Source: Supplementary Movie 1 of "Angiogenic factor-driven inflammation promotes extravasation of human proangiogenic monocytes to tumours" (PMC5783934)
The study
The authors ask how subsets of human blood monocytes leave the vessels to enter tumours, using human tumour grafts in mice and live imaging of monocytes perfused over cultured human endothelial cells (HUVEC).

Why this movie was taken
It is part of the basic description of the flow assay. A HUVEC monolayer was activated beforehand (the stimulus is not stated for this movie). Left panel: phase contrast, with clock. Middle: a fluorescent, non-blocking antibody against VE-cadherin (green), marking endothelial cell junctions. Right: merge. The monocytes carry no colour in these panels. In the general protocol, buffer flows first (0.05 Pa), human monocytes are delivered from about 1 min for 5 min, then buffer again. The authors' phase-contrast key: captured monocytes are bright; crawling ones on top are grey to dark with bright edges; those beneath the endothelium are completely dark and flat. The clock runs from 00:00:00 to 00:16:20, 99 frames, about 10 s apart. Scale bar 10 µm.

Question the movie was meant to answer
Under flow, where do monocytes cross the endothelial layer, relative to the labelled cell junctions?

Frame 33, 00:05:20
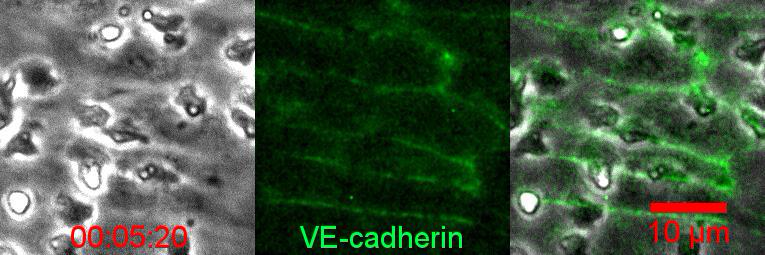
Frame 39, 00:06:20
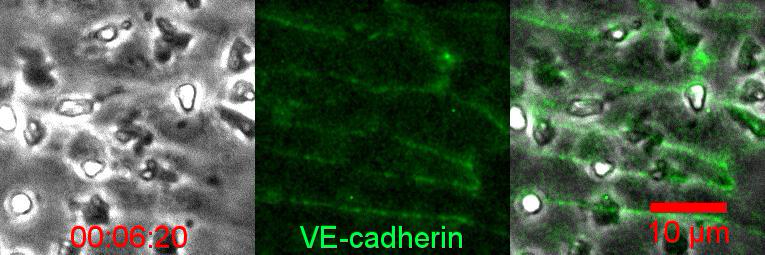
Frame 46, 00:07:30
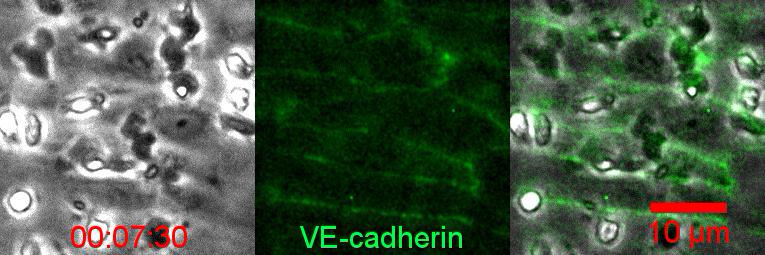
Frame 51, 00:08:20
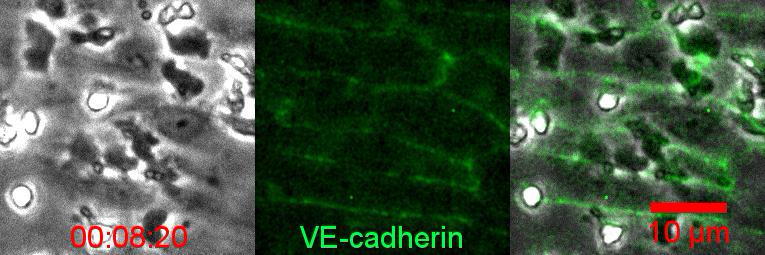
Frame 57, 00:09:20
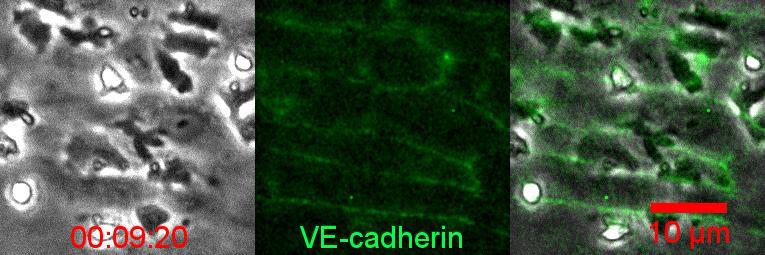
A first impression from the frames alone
A monocyte draws out a thin thread and seems to leave a small ringed body behind. Seen: a dark monocyte carries a small side knob at about 06:00-06:30. At 07:00 the knob is a ringed bead on a thin stalk while the main body has moved away. From 07:20 to 08:50 the ring stands alone with no visible stalk and drifts only slightly, while the monocyte changes shape elsewhere. Established: migrating leukocytes can leave membrane fragments from stretched tails or retraction fibres. Inference: the cell tore off part of a firmly adhered tail, which could leave adhesion or chemotactic signals on the endothelium. The earlier notes describe this cell only as changing shape. An older dark speck lay nearby, so dragged debris is a real alternative.

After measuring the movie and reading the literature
Monocyte tail knob seems drawn back, not abandoned
One white blood cell on cultured vessel lining draws out a thin tail with a small ringed knob, but its body, hidden behind the movie's clock, stays beside the knob, which drifts towards it and is lost from view at its edge about three minutes later.

First, what could not be tested: nothing labels monocyte membrane or platelets, and a continuous tether after frame 45 was not shown. Everything below concerns one cell in one movie.

The first reader saw a monocyte draw out a thin tail with a ringed knob and apparently abandon it. The knob and stalk are real. A faint side extension in frames 36-40 becomes a ring on a stalk in 41-43, and the ring matches above the field's 99.9th percentile through frame 47 and at or above it in 51-54.

The abandonment is not supported. In the phase panel the red clock lies over the cell body, so the ring looks alone. The merge panel has no clock there. The body stays beside the ring and, between frames 42 and 46, changes in place from dark and flat to a bright dome. The stalk points at the body in 5 of 5 frames from 41 to 45. In 46-57 it is the darkest direction in only 3 of 12, which is about chance, although a link is visible by eye in 49-53. In reliably matched frames the distance from ring to body centre falls from 30-33 to 24-28 px, while the dark speck beside the ring barely moves. At 56-58 the ring meets the body's edge and is no longer seen; this last step is by eye, since the matches there are within noise. The speck is still visible afterwards.

The best account, about 62% likely, is a rear knob drawn back as the cell rounded up. The knob may instead have broken and been picked up by the same cell, or be an attached platelet. Reabsorption, adhesion and any signal left on the endothelium are untested.

The dark-to-bright change might suggest return from beneath the endothelium, because the authors score dark, flat cells as transmigrated. But one cell in Movie 2 and one in Movie 4 go dark, then bright, then dark again, so spreading and rounding on top is simpler. The movie cannot decide.

Two beads near the top may truly separate from monocyte tails at about frames 30 and 38-39. Their tracking failed its control, and platelets are not excluded.

The source paper's text and the figure of this experiment, Supplementary Fig. 6, do not mention knobs or beads. Rear knobs and shed bodies are known for monocytes and neutrophils. The focal event is probably ordinary tail retraction, made to look like shedding by an overlay.

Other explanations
1. Knob broke off near frame 46 and was then touched, covered or taken up by the same cell: about 18%. For: faint link in 46-48 and no significant tether later. Against: it moves towards the body while the neighbouring speck does not. It still would not be a body left behind by a departing cell.
2. Platelet or small particle attached to the monocyte: about 18%. For: a third of the cell's width, ringed look, no label. Against: it begins as a faint extension continuous with the cell (36-40).
3. Old speck dragged aside: about 2%. Against: a speck is seen beside the ring and outlasts it; for: the speck's identity back to frame 1 was not tracked.
Separate question, the dark-to-bright change as reverse transmigration: about 15%. For: the authors' key reads dark and flat as beneath; the cell straddled a labelled border in 36-42. Against: one cell in each of Movies 2 and 4 goes dark, then bright, then dark again; the VE-cadherin trace was too noisy to test for a gap.

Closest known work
Nearest: PMC11625823 (opened): monocytes form about 2 µm migrasomes on retraction fibres at the rear and shed them in mouse vessels. Same: cell type, knob on a rear tail. Differs: labelled and shed; the focal knob is unlabelled and not left behind. Nothing is left as new for the focal cell.
PMC13694715 (opened): neutrophil tethers to luminal endothelium and fragments near adhesion sites, more in GPR84 knockouts; mouse neutrophils.
PMC7806483 (opened): neutrophil trails from detached elongated uropods; different cell, true detachment.
PMC10431918 (opened): delayed uropod detachment in neutrophils; cites Hyun et al. 2012, which I could not open.
PMC5357784 (opened): phase-bright/dark scoring and reverse migration of human monocytes; static assay; bears only on the dark-to-bright change.

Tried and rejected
First ring tracker jumped to the bright body's rim; replaced by template matching, which itself falls into noise at 48-49 and 55-57. Wide-box pixel counts had a bad background region; redone. VE-cadherin ridge trace too noisy and bleached to show or exclude a gap. Spoke test supports the stalk only in 41-45; rank 2-3 results are not evidence. Speck tracker jumped at frame 50. Bead tracking failed its control. A search for platelets shed by crossing monocytes found nothing direct.

